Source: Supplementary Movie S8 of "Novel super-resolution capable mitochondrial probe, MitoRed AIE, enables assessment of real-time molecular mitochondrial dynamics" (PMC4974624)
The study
The authors stain living COS-7 cells with MitoRed AIE, a lipophilic mitochondrial dye, and use 3D dSTORM and single-molecule tracking to examine mitochondrial movement and membrane mobility.

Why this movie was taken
It tests high-speed imaging of thin mitochondrial tubules. No drug treatment is stated for this cell. It is a single panel of reconstructed data, not a raw camera image: each dot is one localised dye molecule, so dots mark stained mitochondria. Colour is detection time, not depth or intensity: red is earliest, then yellow, green and cyan, with blue latest. The colour bar runs from 0 to 100,000 camera frames at 5 ms per frame (about 500 s). The movie opens with all molecules from the whole recording overlaid, which is not a single time point, then changes to the time series. One object in the field is a thin mitochondrial tubule; the frames carry no label for it. Scale bar 3 µm.

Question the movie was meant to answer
How do the shape and position of mitochondria, including thin tubules, behave over the recording?

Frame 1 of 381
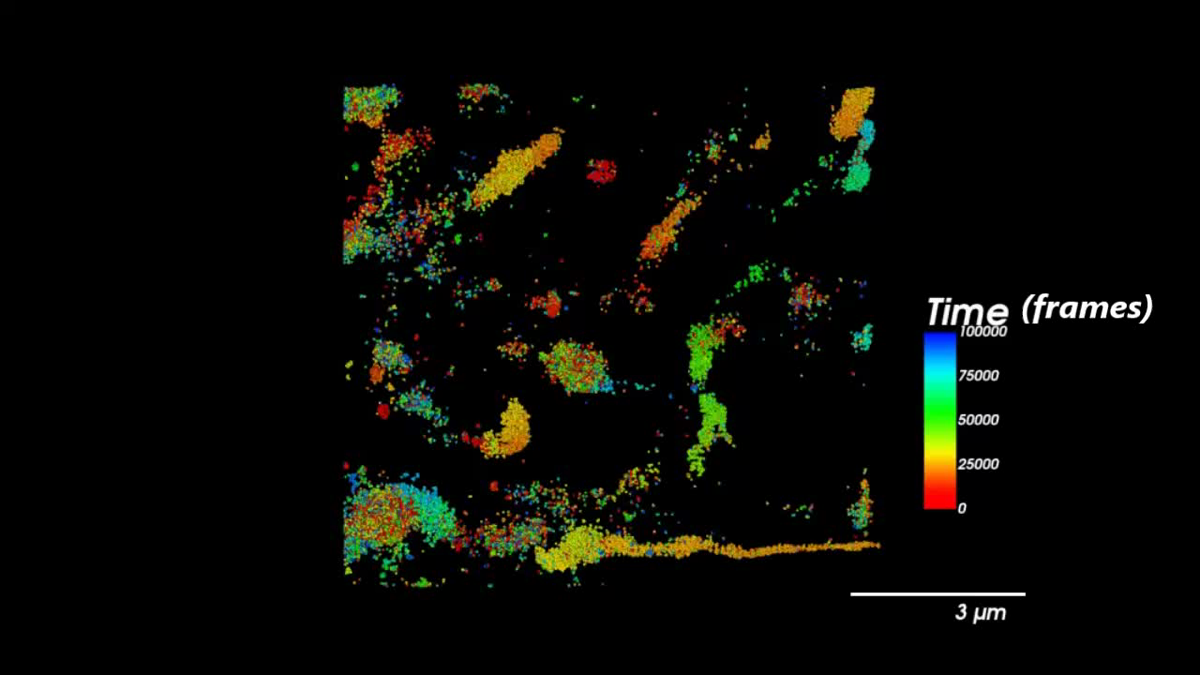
These are mitochondria in a living COS-7 cell: double-membraned organelles that make ATP and are continually reshaped by fusion, fission and motor transport along microtubules. In other COS-7 work, the kinesin KIF5B draws thin tubules, 80-350 nm across, rapidly out of mitochondria, and these extend and retract [PMC7478960]. MitoRed AIE enters mitochondria as a lipophilic dye, so localising its single molecules over about 500 s probes where each organelle lies and how it changes shape.

This opening view pools the whole recording, so it shows the places mitochondria occupied, not one moment. A compact body left of centre carries intermixed early and later detections, so it probably stayed put for much of the recording. The large body near the lower left corner has a mixed core but a distinctly later flank (roughly 300–400 s), suggesting that it shifted or bulged that way. Several rods and a crescent were each detected mainly in a narrow window, as expected if they passed through, although focus changes or bursts of dye emission could do the same.

Along the lower edge, a tubule about 4.5 µm long was detected at roughly 120–145 s. Its outer half is only 0.1–0.15 µm wide, and it swells to about 0.3 µm in places nearer a thicker body detected slightly later (roughly 150–180 s). The tubule may have drawn back into that body; the time series must test this.

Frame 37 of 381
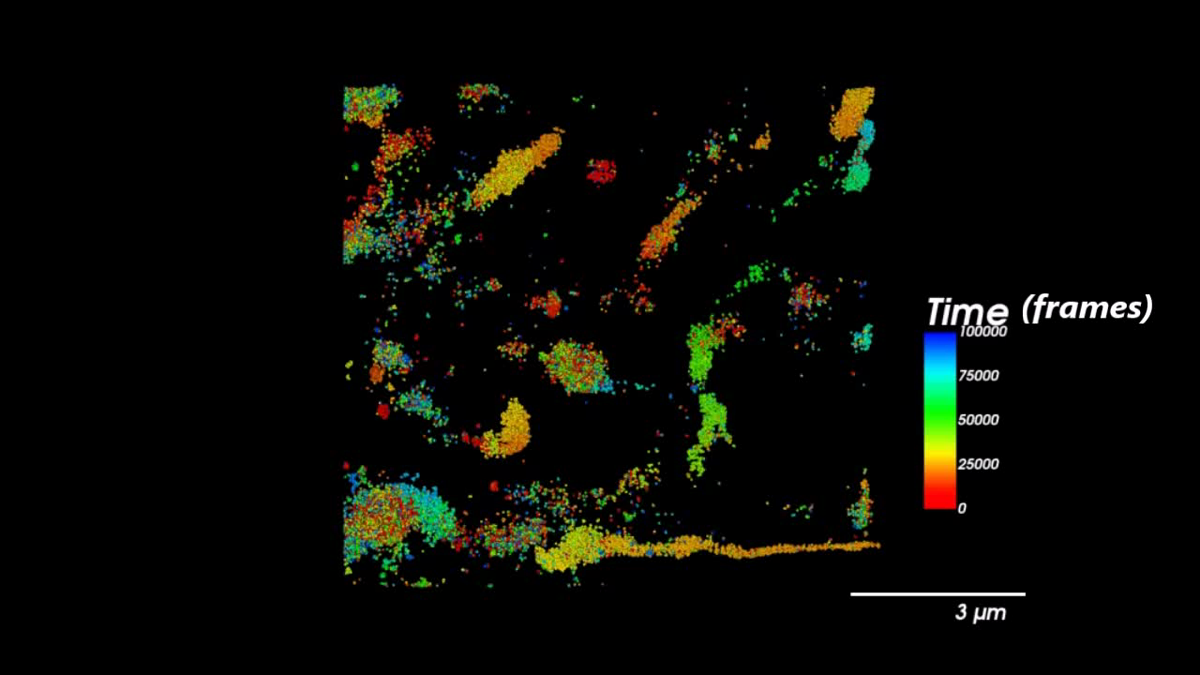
The mitochondria show no change over this interval. Every body, rod and tubule keeps the same outline and the same detection times, because the view is still the pooled map of the whole recording and no biological time has passed. This stillness therefore says nothing about whether the organelles were anchored or moving, and the proposed retraction of the thin tubule into the thicker body remains untested until the time series begins.

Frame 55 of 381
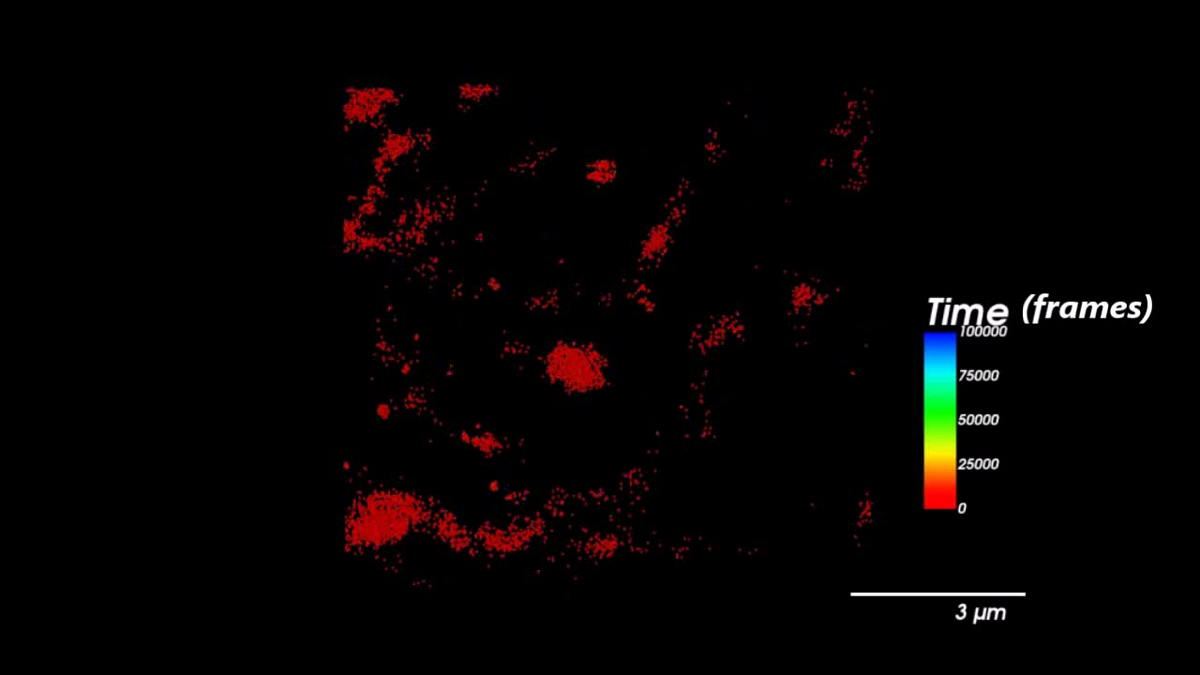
The time series has begun, and in its opening window (all detections are early, roughly the first 50 s) only some mitochondria occupy the places seen in the pooled map. The compact body left of centre is already dense and near its full outline, which supports its having stayed put. The large lower-left body shows its core but not its later flank, so that flank was added afterwards, by a shift or a bulge.

That lower-left body also appears drawn out along the lower edge: a curved band about 2 µm long and 0.3 µm wide leads from it, with only narrow breaks. It may be a tubule of the same mitochondrion, or a row of small neighbours.

The long thin tubule and the thicker body it meets are not detected. The outer part of their path is almost empty, and the inner part holds only scattered molecules and one small cluster, perhaps dim or out-of-focus membrane, so the tubule could still extend, slide in or enter focus. The crescent is also absent, apart from a small cluster at its lower-left tip, which may be a mitochondrion that later moves or grows there.

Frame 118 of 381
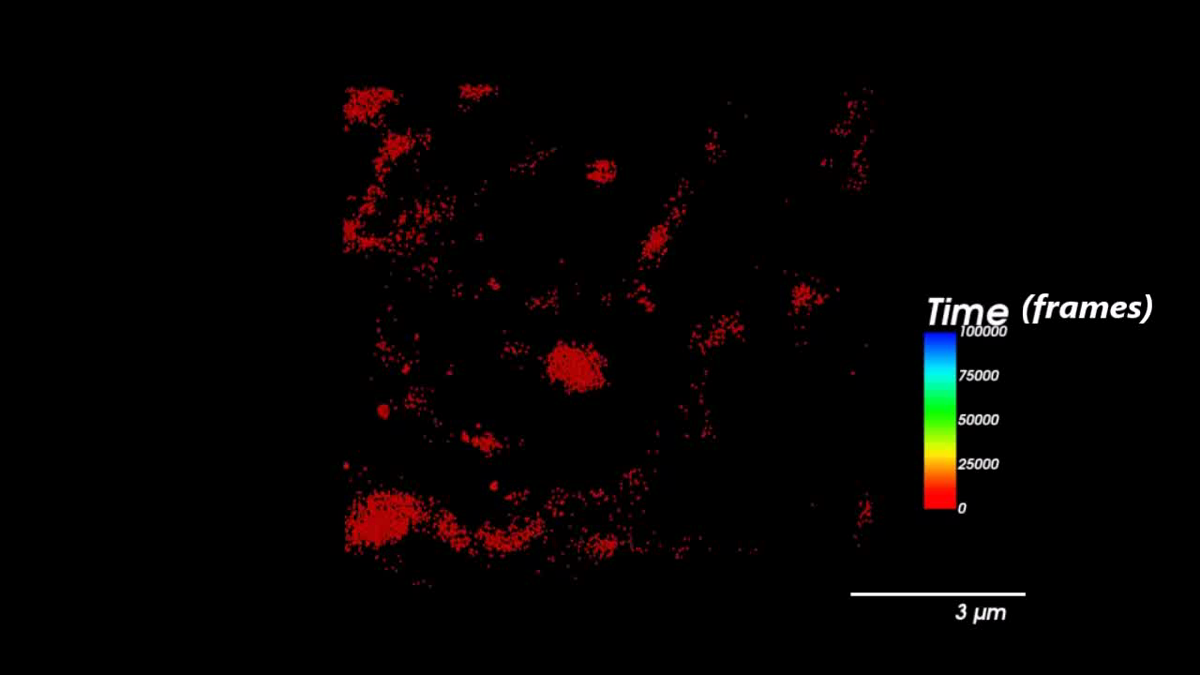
The mitochondria do not visibly change here, and probably no biological time has passed. Even individual molecules keep their positions in the compact body, the lower-left body, the curved band leading from it and the sparse clusters. MitoRed AIE molecules that were blinking and diffusing in living membrane would give a new scatter of positions with each new sample, so this is most likely one early set of detections held on display. The stillness is therefore not evidence that these organelles are anchored, and it adds nothing to the case that the compact body stayed put. Whether the long thin tubule grew out, slid in or came into focus also needs the next time window.

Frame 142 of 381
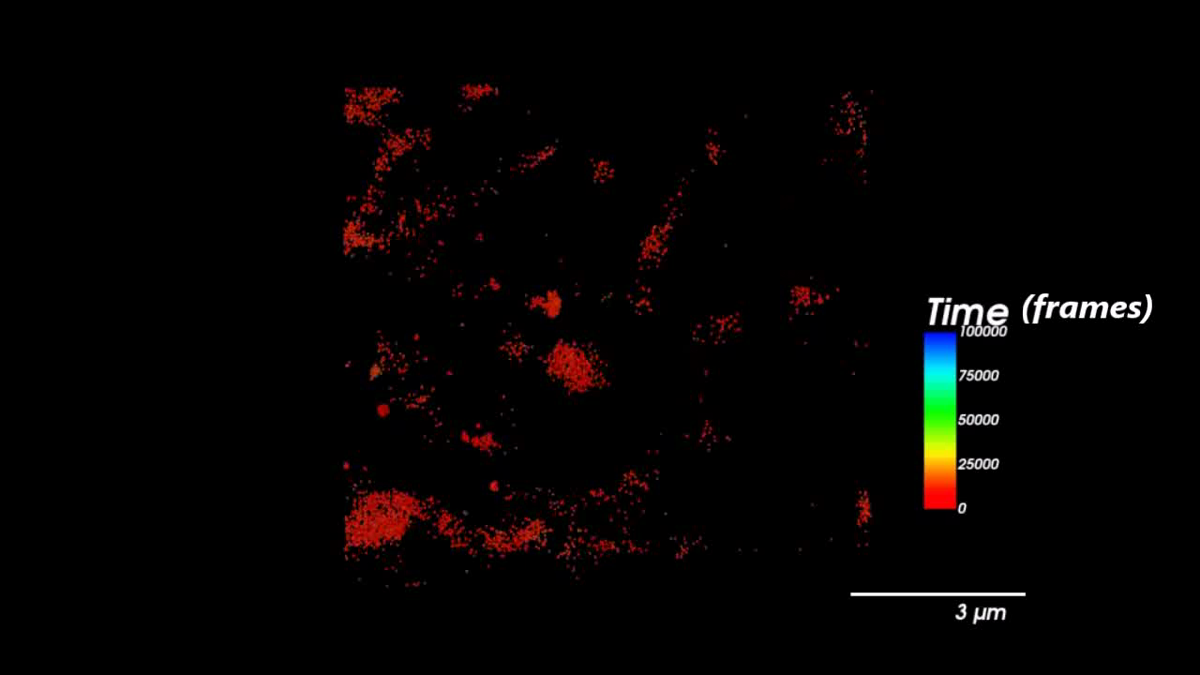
Biological time is advancing again, and mitochondria are behaving differently from place to place. The compact body keeps its outline while slightly later MitoRed AIE detections mix into it, which is better evidence that it stayed put. The core of the large lower-left body persists too, still without its later flank, but the curved band leading from it thins: roughly half of its first micrometre is lost unrefreshed, while the cluster at its far end keeps nearly all its detections. The connecting tubule may be breaking, retracting or leaving focus, or simply running short of emitting dye.

About 1 µm above the compact body, a sparse patch quickly becomes a dense cluster about 0.5 µm across, with somewhat later detections, and then gains little. A mitochondrion or tubule tip may have paid a brief visit or come into focus there, but a burst of dye emission would look similar. The small round body higher up loses most of its detections, as expected if it left the focal layer, moved away or ran short of emitting dye. No trail links the two, so this is not evidence of travel between them.

The long lower tubule is still not resolved as a continuous line, so its growth or retraction remains untested.

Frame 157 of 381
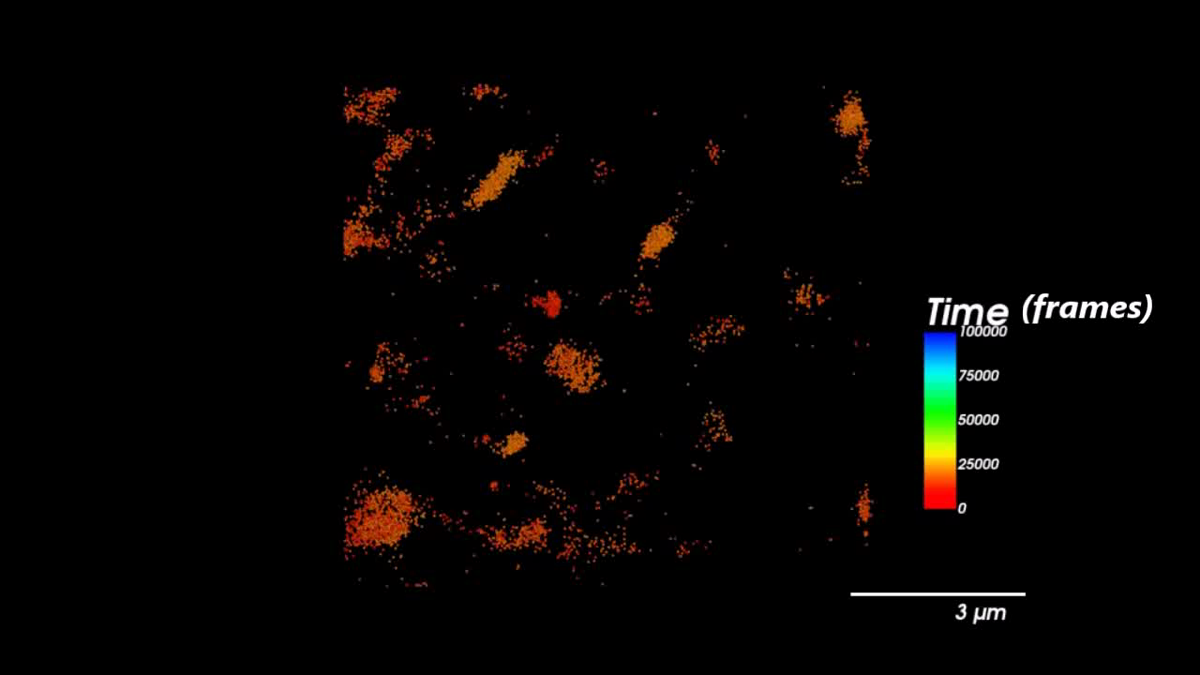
Mitochondria are now being detected at new sites, while the compact body stays where it was. By the latest detections (roughly 70-100 s), fresh MitoRed AIE molecules have largely replaced the earlier ones there within nearly the same outline, strengthening the case that it is held in place.

In the upper left, a rod about 1.3 µm long emerges from scattered molecules. Its lower end fills first, then its upper end, as if a mitochondrion slid or extended along its axis. However, sparse molecules already lay along that path, so entry into focus or a dye burst remains possible. A short thick rod also condenses toward the upper centre, and a body appears at the upper right edge. Below the compact body, one small cluster fades and another forms about 0.5 µm to its right, perhaps a short step by one organelle, though their continuity is unproven.

The curved band beside the large lower-left body has now almost vanished next to that body, leaving a gap of about 1 µm before the lower-edge cluster, which keeps refreshing. If the band was one tubule, it has broken, retracted or become too dim to detect; fission is not shown. The cluster above the compact body keeps its early detection times as its neighbours refresh, as expected of a brief burst or visit. The long lower tubule remains unresolved.

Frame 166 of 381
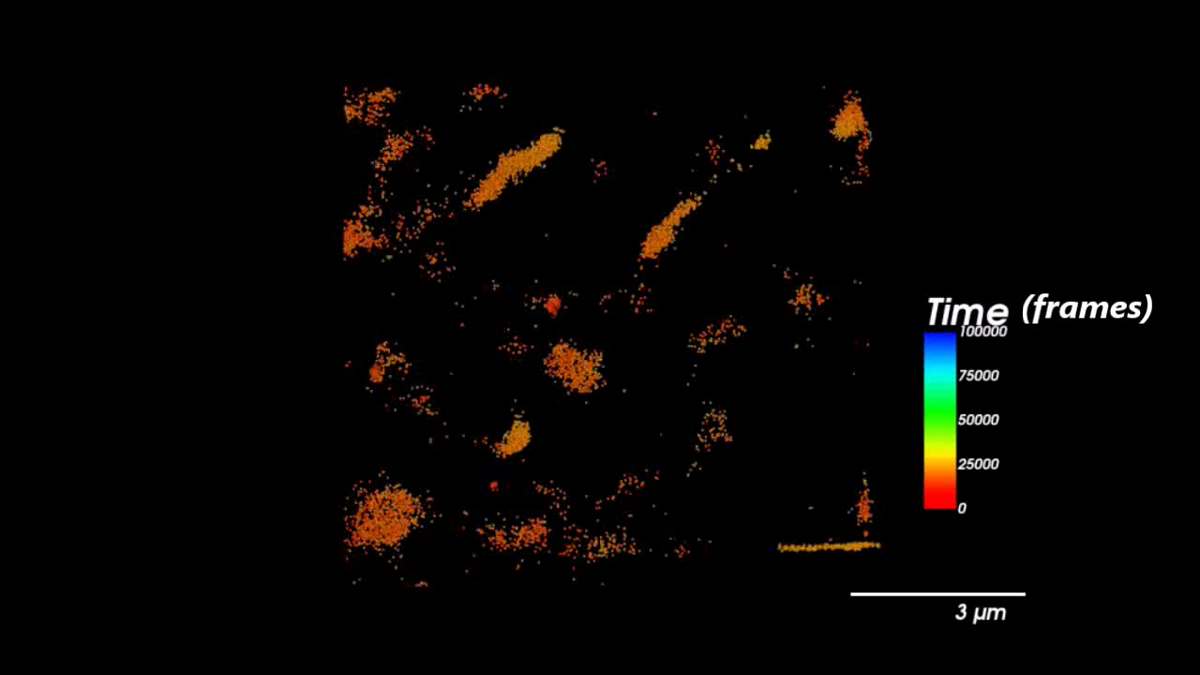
A thin mitochondrial tubule is now entering from the field edge at lower right. Its front advances about 1.1 µm between successive views, roughly 0.18 µm/s, leaving a nearly straight line about 1.8 µm long and little more than 0.1 µm wide. Almost no molecules lay there before, which weakens the idea that this stretch was already present but poorly labelled. Filling from the edge inward suggests a tubule pulled along a microtubule by a motor, or a short organelle sliding. Because older detections linger in the display, a sliding organelle's track would look like elongation too.

Two other mitochondria lengthen on their axes. The upper-left rod gains about 0.7 µm. Toward the centre, a thicker body gains a narrower projection, quickly and then hardly further. A newer cluster appears about 1.4 µm ahead on the same line with only scattered molecules between, so it may be a fast-moving tip or a separate organelle.

The compact body refreshes in place, so movement here is selective and unlikely to reflect whole-field drift. Retraction of the thin tubule remains untested.

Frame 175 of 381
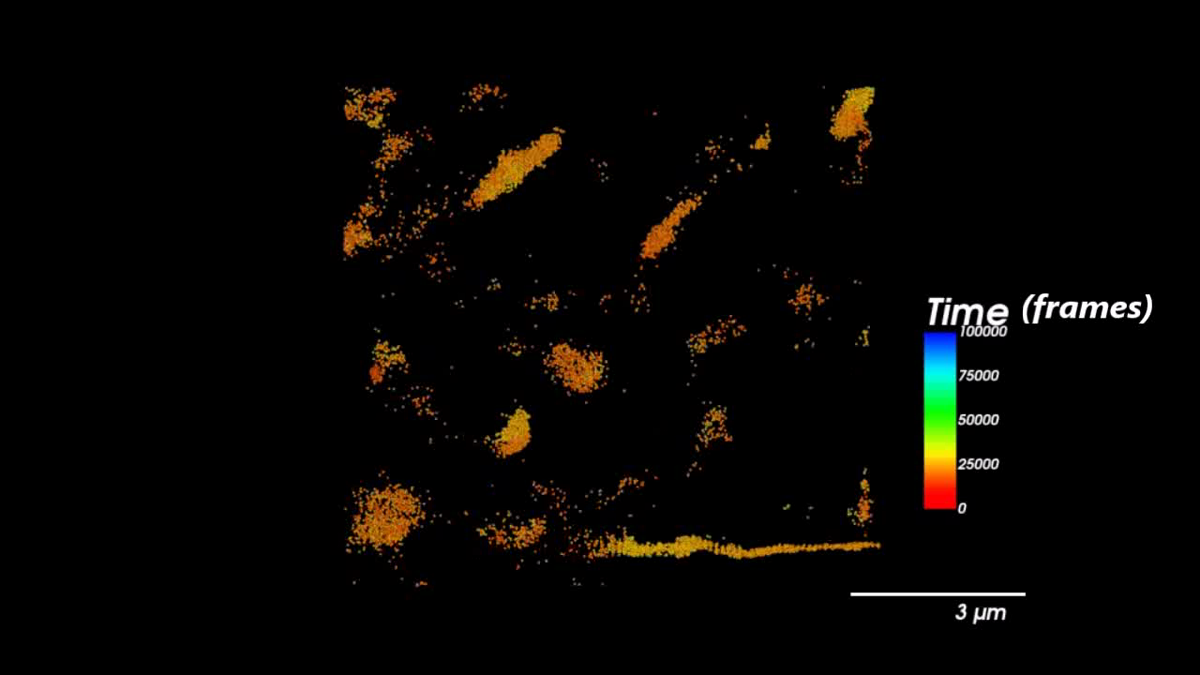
The mitochondrion entering at lower right advances about 3 µm along one line, and its track now spans nearly 5 µm. The front moves on in every view, at roughly 0.15-0.18 µm/s judging from detection times, a plausible speed for motor transport on a microtubule. MitoRed AIE detections become later from field edge to front, while the thin rear stretch, only 0.1-0.15 µm wide and marked by fine cross-bands, gains almost no later ones. A lasting tubule should keep refreshing as the compact body does, so this favours a short organelle sliding past and leaving its path on display, although sparse dye emission in a stable tubule remains possible.

The thicker segment, about 0.3 µm wide, forms last, at the front, so the idea of retraction into an existing body looks wrong. Widening there probably reflects slowing, sideways wobble or a broader part arriving.

Elsewhere, the upper-right body extends about 0.5 µm to the field edge, and the crescent fills upward. The cluster above the compact body has largely gone, supporting a brief visit or dye burst.

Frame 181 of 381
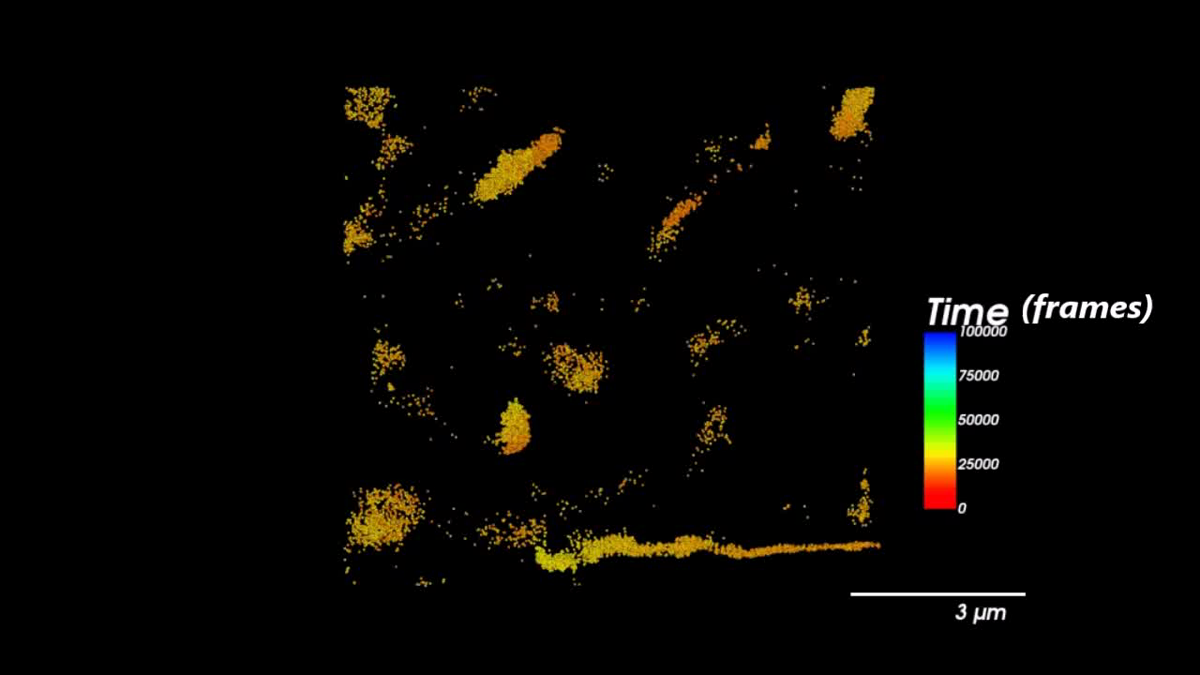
The mitochondrion on the lower track keeps advancing but changes course. Its front gains about 0.4 µm, then about 0.8 µm in the next equal step, veering toward the lower edge before curling slightly upward, and the track now spans nearly 6 µm. A motor-driven organelle following a curved microtubule or switching to another would turn this way, though no microtubules are visible. The thin rear keeps its older detection times while MitoRed AIE refreshes elsewhere, again favouring a sliding organelle over a growing tubule.

The two upper rods are also redistributing. The upper-left one refreshes only along its lower part, so its upper extension has probably withdrawn. The thicker lower body of the central one largely vanishes, leaving mainly the older narrow projection. This favours movement out of that site over stable elongation, although focus loss is possible.

The compact and lower-left bodies refresh in place, and the crescent lengthens upward by only 0.1–0.2 µm.

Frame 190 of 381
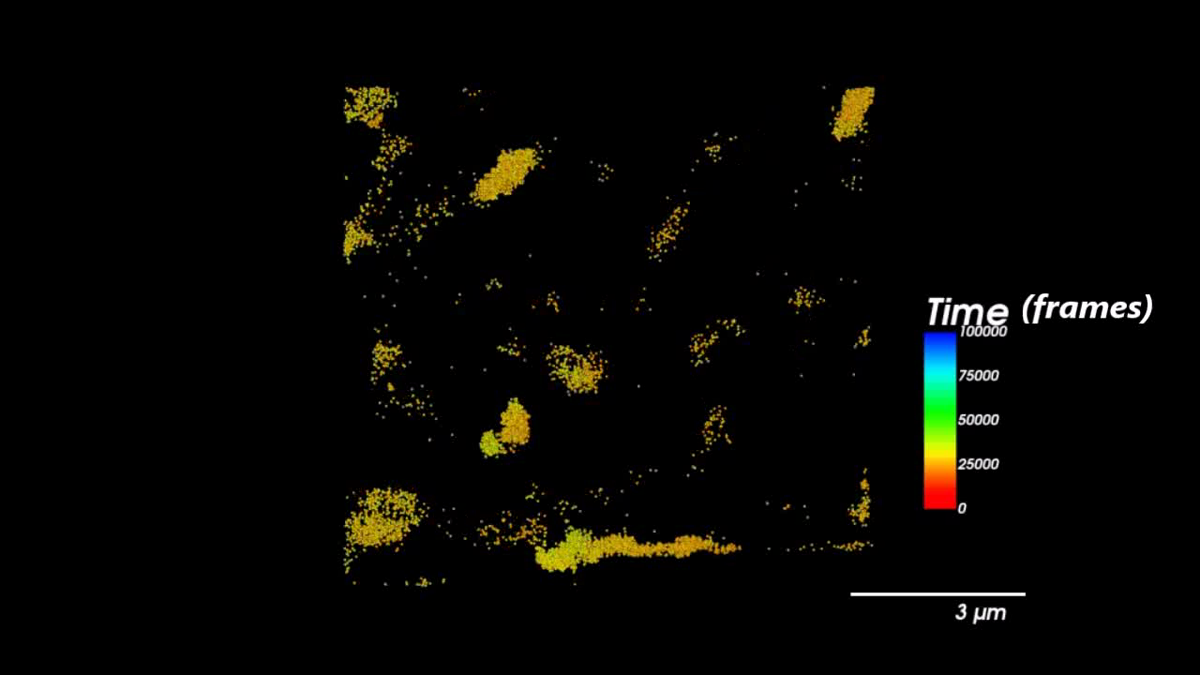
The mitochondrion on the lower track has stopped advancing and may be edging backward. No detections appear beyond its previous front, while the newest MitoRed AIE molecules first pile up at the tip, then shift about 0.5 µm up and back. Stalled motors, a switch between opposing motors or a swinging end could do this. Behind it, the track vanishes from the field edge forward, oldest part first, losing about 2.4 µm. Those molecules were never much refreshed before they expired from the display, so this is not a retraction seen live; it strengthens the case for a short organelle that has already passed. Sparse molecules remain there, so a dim thin tail is possible.

A new cluster about 0.35 µm across forms beside the crescent's lower-left end, whereas its newest detections had been at the top. One organelle may have moved back, or a neighbour arrived; budding is not shown.

The upper-left rod's old extension and the central projection also expire unrefreshed, consistent with brief occupancy. The compact body keeps refreshing in place.

